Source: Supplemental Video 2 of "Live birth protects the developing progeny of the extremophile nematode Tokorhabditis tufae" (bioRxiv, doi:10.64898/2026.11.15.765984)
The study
The authors compare reproduction in Tokorhabditis tufae, a live-bearing nematode from hypersaline, arsenic-rich Mono Lake, with that of egg-laying nematodes such as Caenorhabditis elegans. They examine development of the progeny, stress survival, and the nerves, muscles and behaviour involved in releasing progeny.

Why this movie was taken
It is part of the comparison of the vulva (the opening through which progeny leave) in the two species. Left panel: C. elegans, releasing eggs. Right panel: T. tufae, giving birth to a larva. Both are day-2 adults, apparently wild type, with no drug treatment mentioned. The images are greyscale transmitted light, with no fluorescent marker. According to the methods, such recordings were made with a 10x objective on animals in buffer on agarose pads, using moving-stage microscopes that follow the animal, at 20 or 120 frames per second; which rate applies here is not stated. Playback is described as real-time; no clock is printed. Scale bar 50 µm in each panel.

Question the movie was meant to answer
How do the vulva and the tissue around it behave before, during and after release of progeny in each species, and do the two species differ?

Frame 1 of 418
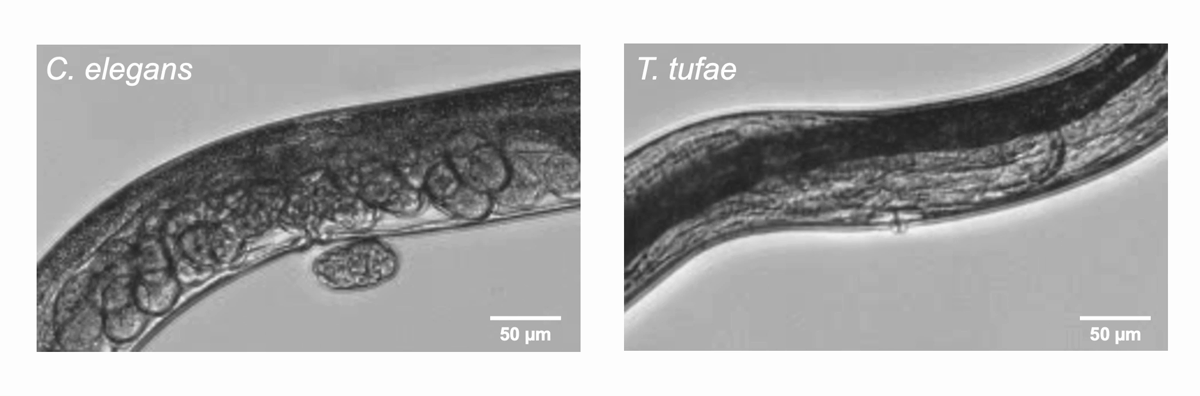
Both worms hold progeny in a uterus that opens through a ventral, mid-body vulva, and both appear to be between releases, with the vulva closed. In C. elegans, known work shows that vulval muscles attached to the lips pull the slit open while uterine muscles help move eggs toward it. The HSN neurons promote this with serotonin and neuropeptides, and the VC neurons, which synapse on the muscles, help coordinate it. Eggs leave in bursts, as embryos inside a stiff shell. Whether T. tufae uses the same circuit cannot be judged from unlabelled images; the movie tests the mechanics, since a long, flexible, motile larva is a very different load from an egg.

The C. elegans uterus carries a row of rounded embryos on both sides of the vulva, and one oval, many-celled egg already lies outside beside the opening, so it was probably laid just before recording. In T. tufae, the uterus beneath the dark intestine is packed with long, lengthwise strands, probably hatched larvae lying side by side, one perhaps bent back on itself. Its vulva is a narrow transverse slit with small protruding lips, and nothing is emerging. Embryos have therefore apparently hatched inside the mother, leaving birth to depend on dilation, pushing, larval movement, or some combination.

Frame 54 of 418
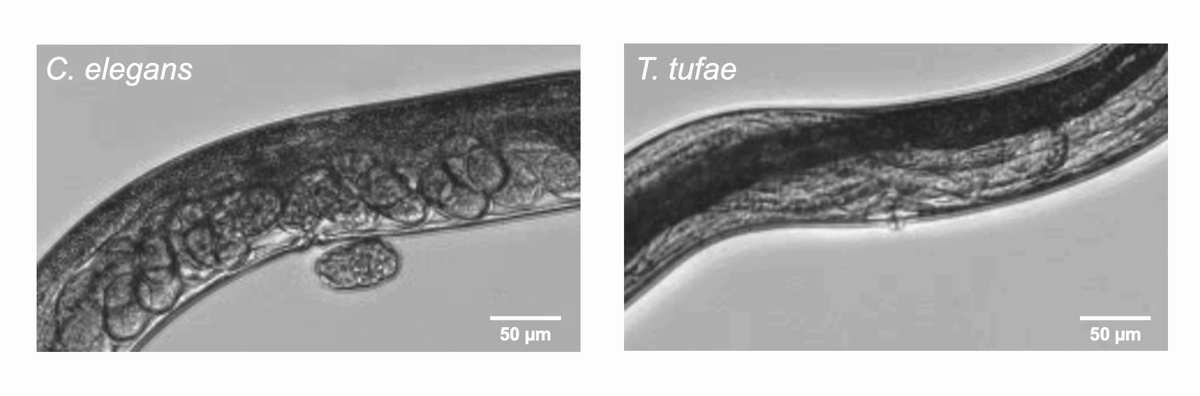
In T. tufae, the brood is rearranging behind a closed vulva. The lengthwise strands above the vulva stayed nearly parallel at first, then tilted into oblique, crossing outlines on both sides of it, and a curved contour now lies just inside the body wall beside the opening. The mother's posture hardly changed, so bending of her body does not easily explain this. The larvae are probably moving themselves, which supports the earlier reading that they have hatched, although uterine contraction could also shift them and a small focus change could exaggerate the effect. The lips still meet at a narrow slit, so this movement alone has not opened the vulva. Whether a larva is being lined up for exit is not yet clear.

In C. elegans, the vulval lips and the tissue just inside them are still shifting over the first ten or so frames, probably the end of the muscle activity that released the egg now lying outside. They then fall still, and from about frame 12 the lips and the embryos around them barely move. The embryos, unhatched in their shells, move only when the mother's tissue does. No new egg has emerged, and the vulva is at rest and closed.

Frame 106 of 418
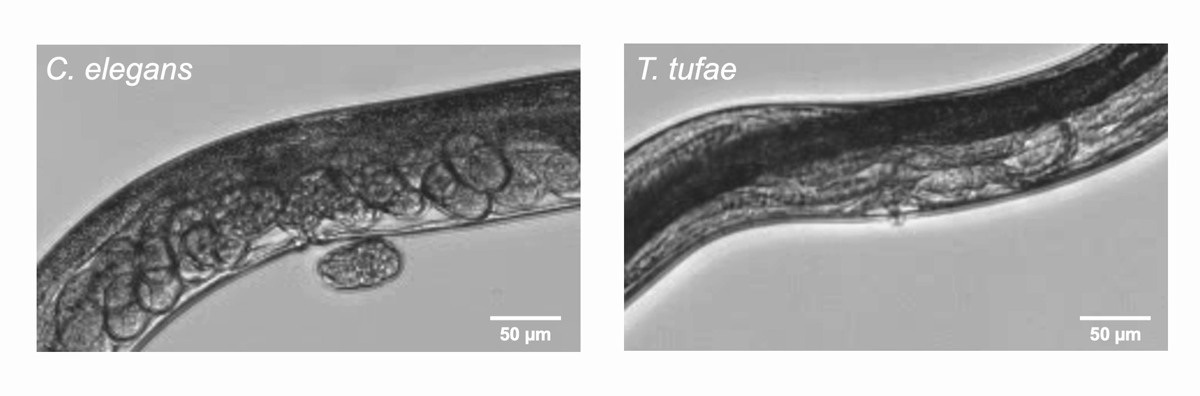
In T. tufae, one member of the brood has moved into place just inside the closed vulva. Between frames 71 and 80, a granular, spindle-shaped outline replaced the crossing strands on one side of the opening. It then broadened into a fuller oval, keeping its tapered end close to the vulva. The lips and body wall stayed about equally sharp, so refocusing is an unlikely explanation; a larva has more probably rolled or slid into view, driven by its own movement or squeezed by the uterus. The oval could be a bent or foreshortened larva, or an embryo not yet hatched, so I can't say that every offspring here has hatched. The vulva has not widened and its lips do not twitch, so lying next to it is not enough to open it.

In C. elegans, the quiet phase ends. From about frame 74 the vulval lips begin to twitch: one lip is drawn about 3-4 µm aside by frame 97, parting from the other, and then moves back by about frame 106, while the dorsal body wall moves far less. These are probably weak vulval muscle contractions. In calcium recordings of C. elegans, such twitches mark the active egg-laying state and are distinct from the stronger contraction that releases an egg [PMC5142809]. No egg leaves yet, and the embryos are only gently displaced.

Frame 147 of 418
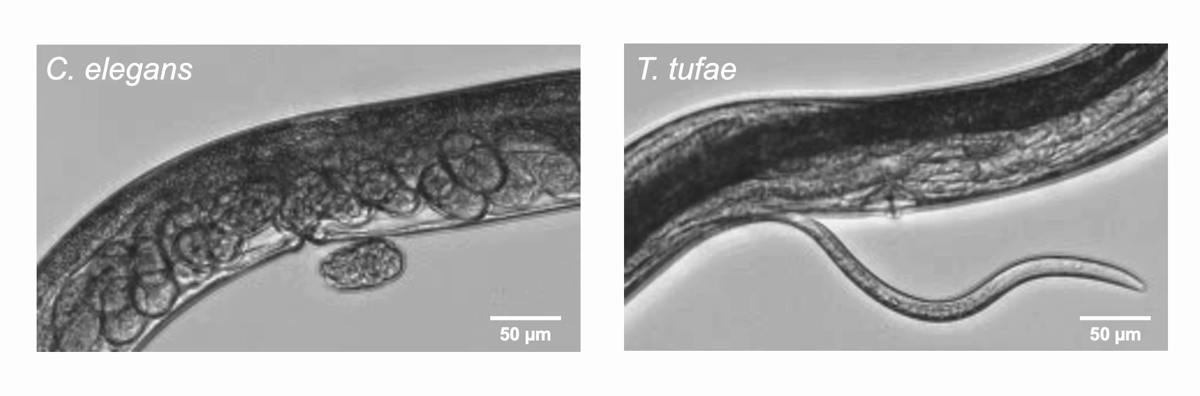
T. tufae gives birth: the vulva lets one larva through and shuts again almost at once. A dark tip fills the slit from about frame 118, and the lips part around it by frame 132 as it noses out slowly. Between frames 134 and 138 the rest, at least 350 µm long, slips out. The gap, about 11-13 µm, is no wider than the larva's own body, and neither the lips nor the mother's back twitch beforehand. The lips thus look pushed apart from inside rather than pulled open in advance. The larva probably drives itself out: in the study's companion recording a larva also leaves a mother killed by SDS, though far more slowly than in a live mother. Maternal pressure or muscle may therefore add speed here, but nothing in these frames shows it. The newborn's bends change by frame 147, so it is alive and motile.

The oval beside the vulva was still there as the tip emerged, so my idea that it was next in line is weakened. A curved outline farther along the uterus disappears with the birth and was probably the newborn. Lines fan inward from the reclosed lips. They may be muscle, folds, or the layered, elongated cells described around this species' vagina [PMC8363662].

In C. elegans, the lips keep twitching. From about frame 133 one is pulled some 6 µm aside and held there through frame 147, while a granular embryo comes to lie against the opening. This looks like stronger, sustained vulval muscle contraction, but no egg leaves yet.

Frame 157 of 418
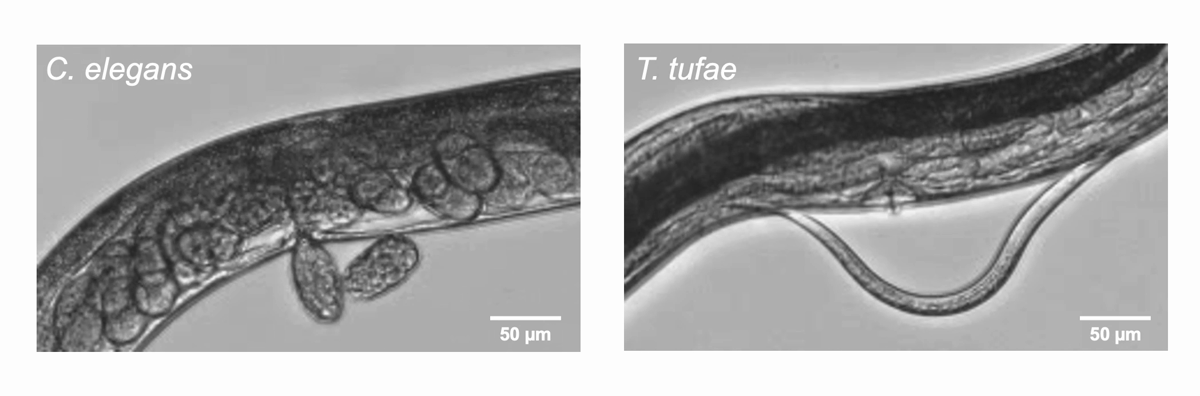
C. elegans now lays an egg, in a quick expulsion after a long build-up. The twitching lips had been held apart since about frame 138, with a rounded, granular embryo pressed against the inside of the opening through frame 156. By frame 157 that outline has gone and an egg hangs outside, its tapered trailing end still at the vulva, and the older egg has been knocked aside. So twitches and a sustained pull on the lips came before release. Strong vulval muscle contraction probably completed the opening while internal pressure pushed the egg out, since an embryo in its shell cannot help. The taper suggests that the shell yields a little or that the lips still grip it. Embryos on one side slide about 3-4 µm toward the vulva as the egg leaves, so the uterine contents shift to take up the space.

In T. tufae, the newborn swings its free end up to its mother by frame 152, turning an S-bend into a U, which confirms active body-wall muscle. The mother's vulva stays shut with its fan of lines intact, so no second birth follows yet. Her body shifts sideways a few micrometres only after the larva is out, perhaps partly because it is pushing against her.

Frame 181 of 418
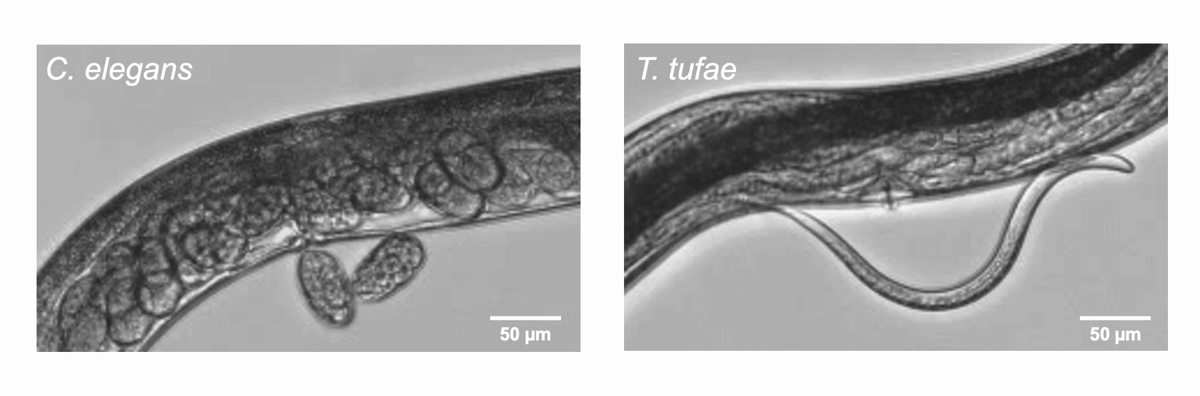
C. elegans completes its release as the vulva lets go of the egg. The tapered end is still attached at frame 161, but by frames 162-163 it has freed itself and rounded up, leaving a smooth oval beside the lips. This favours the idea that the lips were pinching a slightly flexible eggshell, which then sprang back, although a sticky strand could also have held it. The lip that had been pulled aside swings back over frames 162-172, and the lips then lie still, so the vulval muscles have probably relaxed and the twitching has stopped. The remaining embryos settle only slightly, and none follows at once.

In T. tufae, the vulva stays shut and its fan of lines holds steady, so if these are muscles, they are not visibly contracting. Farther along the uterus, a dark curved outline beneath the intestine gives way to banded texture, suggesting that a retained larva has shifted, so brood movement again fails to trigger birth. The newborn slides one end clear of its mother and hooks it while its central U-bend persists, showing local muscle control; I can't tell whether this end is the head.

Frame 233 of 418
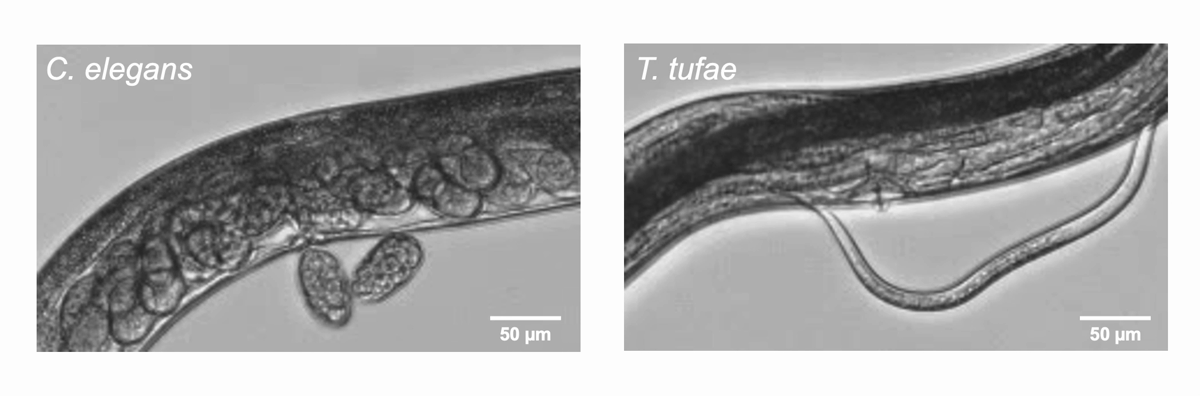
The newborn T. tufae larva is now making coordinated body bends outside, while both mothers stay between releases. Its free end, hooked away from the mother at frame 181, reverses its curl toward her by frame 207. That section then peels off her flank between frames 216 and 224, and the deep U opens into a shallower curve as the tip swings back to her side. Reversing a bend and then spreading the change along the body requires alternating dorsal and ventral muscle contraction, so locomotor control is probably already working at birth. The long, clear stretch behind this blunt tip, before the granular gut begins, suggests the pharynx and thus the head, though I can't resolve it. The other end still touches the mother, but the rear arm thins from about frame 207 and a clear, tapering stretch replaces granular gut there by frame 233. The larva has therefore started to slide forward, blunt end first.

The retained T. tufae brood shifts slightly as the mother's body moves a little, but the vulva stays a narrow slit. In C. elegans, the embryos settle by a micrometre or so; the laid eggs lie still and the lips stay closed and motionless, consistent with relaxed vulval muscles.

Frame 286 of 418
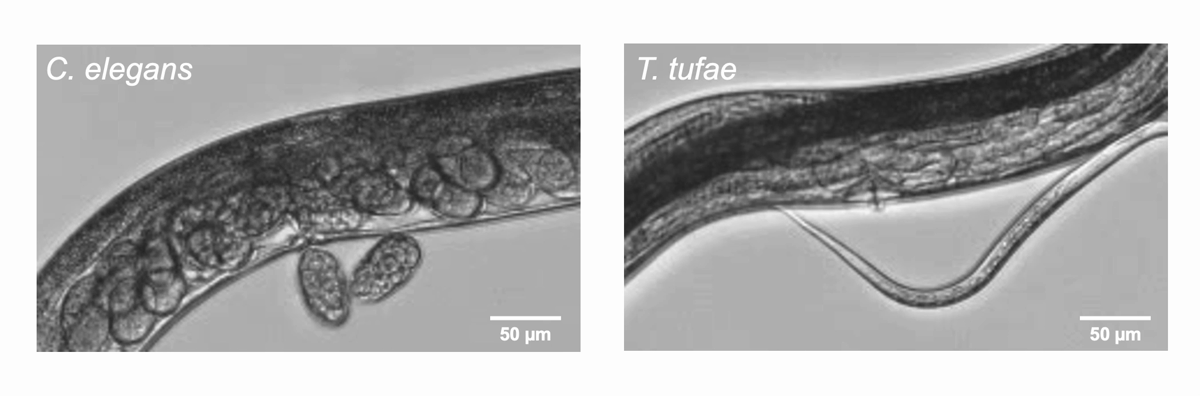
The newborn T. tufae larva crawls on along its mother. Its blunt end, already at her flank, turns to follow her body wall and leaves view by about frame 259. The granular gut advances behind it, while the U-bend stays almost in place and a much thinner, tapering section occupies the rear arm by frame 286. The body thus slides through a nearly stationary bend, as when a nematode passes bends backward along its body while gripping a surface. Contact with the mother probably supplies that grip. The leading blunt end and tapered rear strengthen the head and tail assignment.

In the T. tufae uterus, rounded outlines become clearer beside the vulva by frame 286, so a retained larva or embryo has probably shifted there, but the slit stays closed. C. elegans shows no visible change; its vulva remains quiet between releases.

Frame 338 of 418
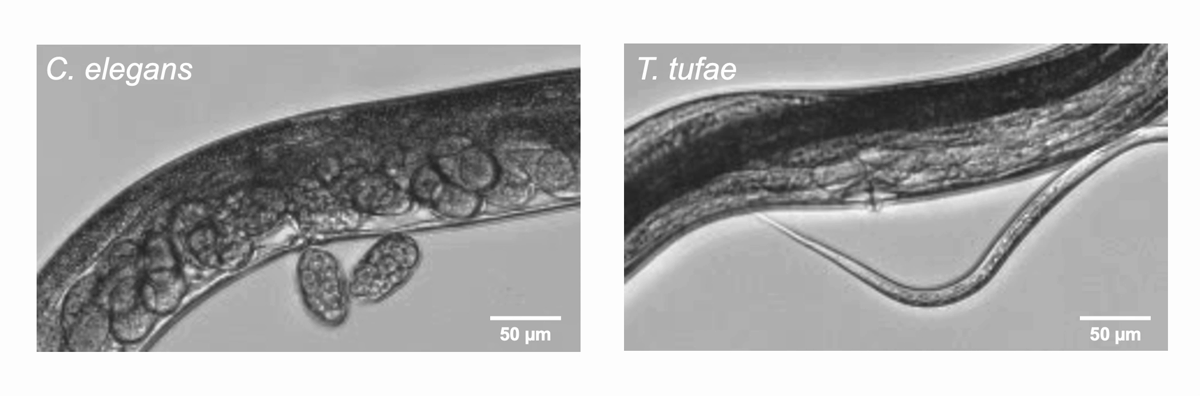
The newborn T. tufae larva has largely stopped advancing and is changing its bend instead. The granular gut stays at nearly the same place along its mother, while the U opens slightly and the thin rear arm straightens, carrying the pointed tail tip about 10-15 µm outward along her flank. The change is gradual, so the body-wall muscles on the inside of the bend are probably relaxing, perhaps with a slight backward slip. The fine taper of this end further supports calling it the tail.

Inside the mother, the clearest movement is in the uterus on the side of the newborn's tail. There, between about frames 298 and 316, a granular, banded body next to the vulva gives way to a clear stretch while the wall around it holds still, so a retained larva has probably slid lengthwise past the opening. On the other side, rounded outlines give way to overlapping strands by about frame 312. My suggestion that they might include an unhatched embryo is therefore weakened, although slight defocus could contribute. The lips stay closed and the fan of lines keeps its form, so brood movement again occurs without visible vulval opening.

C. elegans shows no clear change: its embryos and laid eggs remain in place and the vulva stays closed.

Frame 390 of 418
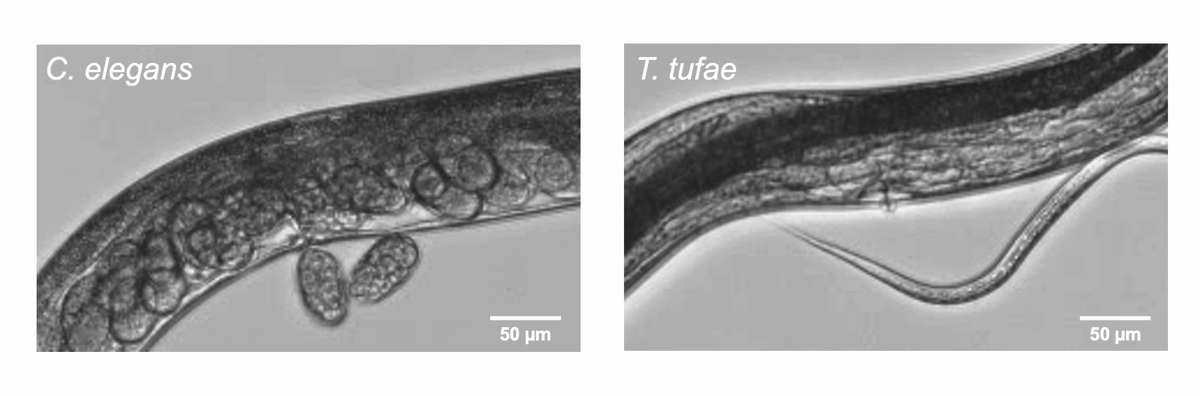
The T. tufae mother remains in a quiet phase after birth. Retained larvae still shift around one another, as lengthwise outlines farther along the uterus re-form into new wavy, overlapping strands by frames 373-390. Small larval movements probably cause this, though slight defocus or gentle uterine squeezing could add to it. The vulva stays a narrow slit with its lips together, again separating brood movement from release.

The mother and newborn move together, her vulva and the larva's U-bend both shifting about 10 µm in the same direction. This therefore isn't evidence of renewed crawling: she may be carrying the larva along, or the specimen or stage may have drifted. The larva's shallow U and fine tail keep nearly the same form, so its earlier advance remains paused.

In C. elegans, the overlapping embryos and the tissue inside the vulva shift only slightly, while the laid eggs stay put. No third egg emerges, consistent with continued relaxation of the vulval muscles.

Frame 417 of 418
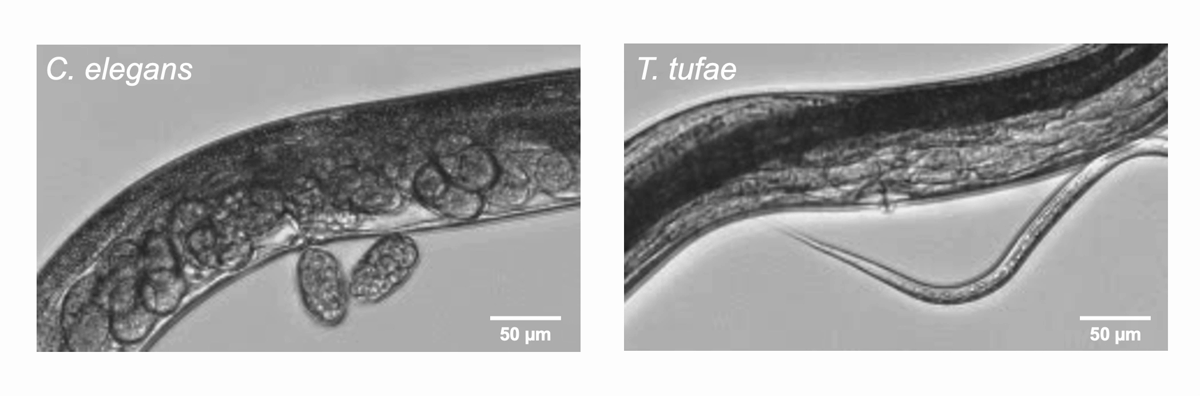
The retained T. tufae larvae keep moving a little behind a closed vulva. From about frame 403, a long dark contour becomes clearer along the ventral wall away from the vulva, while rounded, overlapping outlines re-form nearer the lips. Larvae are probably sliding and bending past one another, although slight defocus or uterine squeezing could contribute. The slit and its fan of lines barely change, and the newborn keeps its shallow U and stays paused.

In C. elegans, the embryos and vulval lips lie almost still, and no egg follows.

Both recordings thus end with the vulva shut after one brief release each, but the two releases were prepared differently. The C. elegans lips twitched repeatedly and were then drawn apart before the egg shot out, as expected if vulval muscle opens the gate for a passive load. The T. tufae lips stayed quiet until a larva's tip was already between them, so a larva pushing its own way through a passive opening fits better than a gate pulled open by the mother. Repeated brood movement accompanied only one birth, so movement alone is not enough; a larva may also need its tip at the opening. One release each and no muscle or neural readout leave maternal help in T. tufae open.

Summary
In both mothers, a ventral vulva holds back the brood and opens only briefly, but what happens beforehand differs. Known work in *C. elegans* shows that vulval muscles open the slit under HSN and VC neuron control; unlabelled images cannot show whether *T. tufae* uses that circuit.

*T. tufae* larvae, apparently hatched in the uterus, rearranged behind closed lips from the start. A larval tip filled the slit from about frame 118, protruded by 132, and the whole larva, at least 350 µm long, was outside by 138. Neither lips nor maternal body wall twitched first, so the larva probably pushed itself out, perhaps with help from maternal pressure. The newborn bent at once, crawled forward along its mother from about frame 207 to 286, then paused. The vulva stayed shut while the brood kept shifting.

*C. elegans* settled after an earlier egg, then its vulval lips twitched from about frame 74. From about 133 a lip was drawn some 6 µm aside with an embryo against the opening; the egg was expelled by 157 and its tapered end released by 163. The shelled embryo had to be pushed out passively. The lips were still again by about 172, and no further egg followed by frame 417.

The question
The movie answers this for one release per species, and the two do differ. In *C. elegans*, vulval twitching (frames 74-133) and sustained parting of the lips (133-156) precede release, and movement ends soon after it. In *T. tufae*, the lips are quiet until the larva's tip is between them (118-132), spread only to about its own width (11-13 µm), and reclose by 138. The load differs too: a slender, motile larva noses through, whereas a broad egg is shot out and stays pinched or stuck at the lips before it separates. One release each, with no muscle or neural readout, cannot show how general this is or exclude weak maternal contraction in *T. tufae*.

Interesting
1. Birth in *T. tufae* may be driven by the larva. In the study's companion recording, a larva leaves an SDS-killed mother, but takes over 100 frames from tip to exit, against about ten in the live mother beside it. Larval effort may therefore suffice, with maternal pressure or muscle adding speed. Confidence is moderate. Timing many births from live, paralysed and dead mothers, and with immobile larvae, would separate the two.

2. Larvae in the uterus shift repeatedly, yet only one birth follows. Brood movement alone therefore seems insufficient; a larva may need its tip at the opening. In *C. elegans*, by contrast, accumulated eggs promote the active state in which vulval muscles twitch [PMC5142809]. I am fairly sure of the movement, less sure of what selects the larva. Tracking individual larvae before birth would test this.

3. The fan of lines at the *T. tufae* vulva is faint before birth but clear from about frame 138. It could be muscle, folds, or the layered, elongated cells described around this species' vagina, which also has a sphincter where it meets the uterus [PMC8363662]; a change in focus or rotation could also reveal it. Confidence is low. Phalloidin staining and calcium imaging through several births would separate these.

4. The newborn bends and advances immediately, so its locomotor circuit probably works before birth. A blunt tip emerged first and a blunt end later led crawling, with a fine taper at the rear, pointing to head-first birth. Confidence is high for motility, moderate for orientation. Filming many births at higher magnification would test it.

